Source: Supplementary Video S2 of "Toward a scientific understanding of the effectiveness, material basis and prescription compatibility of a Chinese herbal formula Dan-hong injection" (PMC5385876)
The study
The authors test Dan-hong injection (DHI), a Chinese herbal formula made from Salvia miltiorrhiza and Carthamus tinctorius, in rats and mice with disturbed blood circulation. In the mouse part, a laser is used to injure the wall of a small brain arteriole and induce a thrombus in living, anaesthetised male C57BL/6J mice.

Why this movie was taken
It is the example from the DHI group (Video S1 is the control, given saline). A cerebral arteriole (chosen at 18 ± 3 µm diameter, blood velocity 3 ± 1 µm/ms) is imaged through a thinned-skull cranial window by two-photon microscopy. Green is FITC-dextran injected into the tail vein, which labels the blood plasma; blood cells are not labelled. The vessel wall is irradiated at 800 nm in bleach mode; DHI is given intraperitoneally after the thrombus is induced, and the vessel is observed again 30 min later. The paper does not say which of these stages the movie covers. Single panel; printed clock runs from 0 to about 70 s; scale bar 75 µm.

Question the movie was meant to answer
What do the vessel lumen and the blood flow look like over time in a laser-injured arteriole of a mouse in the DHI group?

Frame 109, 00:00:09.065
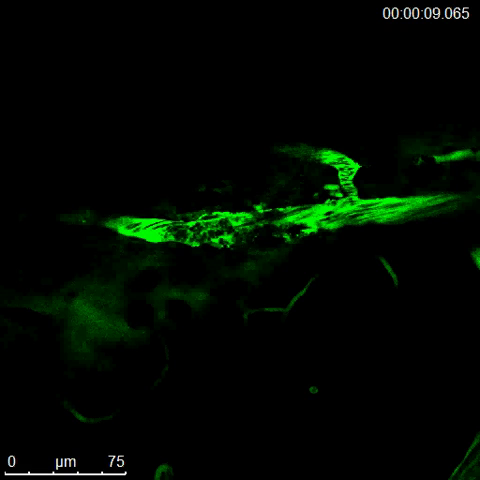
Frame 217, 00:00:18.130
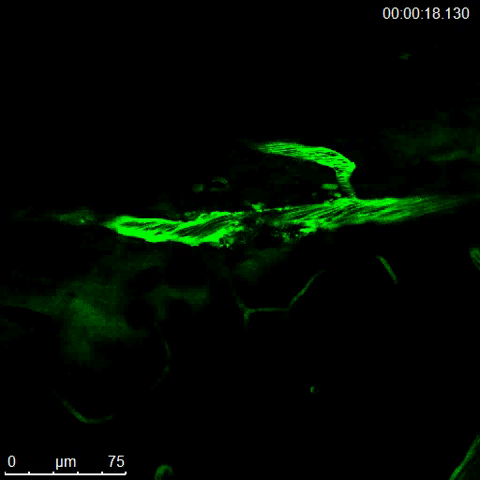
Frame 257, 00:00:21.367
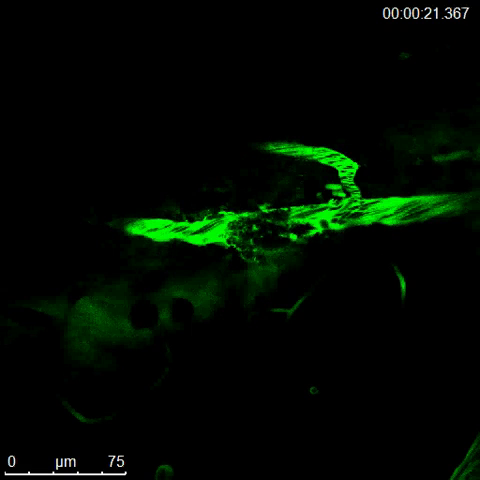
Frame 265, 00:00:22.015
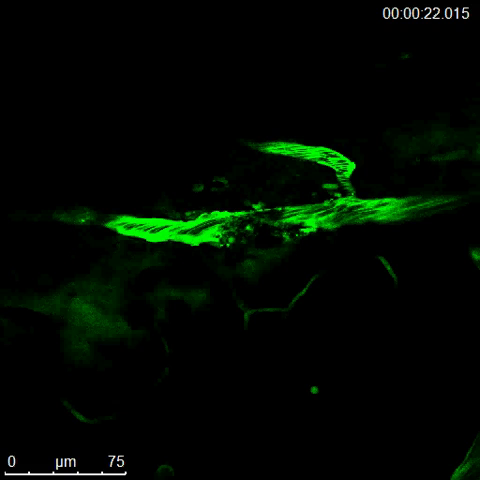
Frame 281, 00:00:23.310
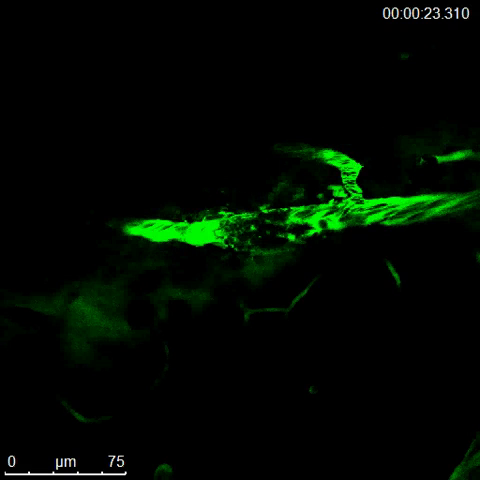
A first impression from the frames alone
The loose thrombus mass grows slowly and fails suddenly, repeatedly, while the core stays anchored. Seen: mottled, unsmeared cell-sized gaps creep away from the branch at a few micrometres per second. Large parts then vanish within one image interval (0.65 s) at about 10, 16.5 and 36.6 s, with a smaller loss near 67 s; red-cell streaks or plasma take their place. The dark core does not move. Established: thrombi formed in vivo often have a firm core and a loose shell that can shed emboli. Inference: the shell may hold until drag exceeds weak adhesion, or a red-cell jam may build and collapse. Only the loss at about 36.6 s is followed by fast flow, so losses from the tail and from the throat seem to have different consequences.

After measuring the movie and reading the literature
Brain clot repeatedly grows, then partly washes away
In one laser-injured mouse brain artery, loose cellular material beside a fixed clot built up and then disappeared within one or two images three times in 70 seconds, about half an hour after injury.

The supplementary legend places this movie 30 min after laser injury, in a DHI-treated mouse. A dark core sits in the arteriole. Beside it, away from the branch, lies a mottled mass of unsmeared, cell-sized gaps. Moving red cells appear as slanted streaks, so mottle marks nearly stationary material.

Three of the four reported losses hold up, in one vessel of one mouse. The edge of the mass retreats about 36 um within one image at 10.4 and 16.8 s, and about 23 um between 35.6 and 36.9 s. Texture correlation collapses, the area brightens and streaks fill it. A detector run blind over 92 image pairs found these three and one false hit, a passing plasma gap that reversed at once. The fourth loss, at 67.3 s, appears only at looser limits with other hits.

'Slow creep' is partly right. The edge advances at 3.8 and 2.2 um/s before the first two losses, but the texture moves at 1.4 and 0.8 um/s, and before the third loss the mass refilled quickly and then hardly moved for about 14 s. The core drifts -0.01 um/s.

The reader's refutation was a change of optical section. Focus matches on both sides of each confirmed loss. For the third, images at other depths also show decline, reset and decline. Depth is therefore not the cause.

What is seen is loss of loose material beside an anchored core. What it is made of, and why it goes, is untested. Gaps of 3.5-4.4 um point towards red cells, so a red-cell jam remains nearly as likely as a weak aggregate. Failure under rising drag found no support: flow was not measurably faster just before the losses. No embolus was seen downstream.

The flow claim rests on one event. Upstream slope falls from 0.247 to 0.180 around the third loss and the throat brightens while neighbouring vessels dim. But the best-fitting step lies an image or two earlier, streak slope within the throat does not change, and flow was equally fast at 0-5 s with the mass present.

The control movie shows a static clot without flow, so it cannot say whether shedding is drug-related.

Figure 2 plots no time course, and the legend's 'hardly to develop' does not fit this movie. Sudden loss after slower growth is known for laser-injury clots (core and shell). This is a well-shown brain case of a known kind.

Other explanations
1. Red-cell jam or stalled pocket beside the stenosis that collapses (about 40%; a mixed aggregate overlaps this). For: spots of 3.5-4.4 um are too big for single mouse platelets and near red-cell size; texture creeps as packed cells would. Against: correlation near 0.9 for seconds before C, as in a bound mass. Not separable without labels.
2. Change of optical section (under 5% for A and B, under 3% for C). For: the tissue jolts often, including at 11.0 and 36.3 s. Against: focus matched around A, B and C; off-plane images repeat the cycle around C.
3. Speed switch of freely moving cells, changing smear only (about 10%, overlaps 1). For: in a raster scan texture depends on speed. Against: mottle persists between images at 0.7-0.9 while streaks run in the same rows; upstream slope unchanged at A and B.
4. Passing plasma gap or detector noise (under 3% for A-C). For: the detector made one such hit, at 25.90 s, which reversed at once. Against: A-C do not reverse.
5. Codec or repeated frames (under 1%).
6. Drug-driven lysis (under 5%, untestable here): losses are abrupt and the mass regrows after each.

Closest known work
Nearest opened: PMC10771506 (passages), mouse laser-injury intravital imaging plus modelling. It calls embolization a discrete event with rapid change of clot volume, against slower growth and deformation. Same: slow growth, sudden loss. Differs: modelling aim; the passages read do not count repeated cycles or concern brain.
PMC13004377 (opened in part): stable core and weakly held, fluid-like shell of laser thrombi in mouse cremaster arterioles. Differs: simulation; smooth growth, shrinkage and stabilization.
PMC2853564 (passages): emboli counted over 3 min from mouse carotid plaque thrombi; shedding up 4-5 fold with P2Y12 block. Differs: vessel, injury, labelled platelets.
PMC9198651 (passages): same two-photon cortical arteriole laser model with plasma dye; passages found do not report shedding.
PMC12421804 (passages): brain micro-emboli review; nothing closer in the passages found.
PMC10912926: not readable.
Memory only: serial embolization in injured mesenteric arterioles is classic; searches did not retrieve it.
Left as new: three losses and regrowth in one brain arteriole still active about 30 min after injury, and the mismatch with the legend.

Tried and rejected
Optical-section change as sole cause: rejected for A-C. Whole-tissue focus score: replaced by a same-row score because brief jolts hit different rows. Absolute speed: not used; line time and scan direction are not given and the downstream estimate was implausible. Throat streak slope: steeper after B (0.131 to 0.255, p 0.005), unchanged at C (0.199 to 0.178, p 0.42); this goes against a throat-flow reading, though the region contains mottle. Front against upstream flow: none overall (rho -0.19, p 0.07) or before 36.6 s (0.15, p 0.30); weak after C, slower with a larger mass (-0.33, p 0.028). Faster flow just before losses: not found. Throat brightness at C is not general brightening: upstream vessel fell 121 to 103 and branch 19 to 17. Loss D: dropped. Regular period: intervals are irregular. First S1 measurement used wrong coordinates; redone in a check.

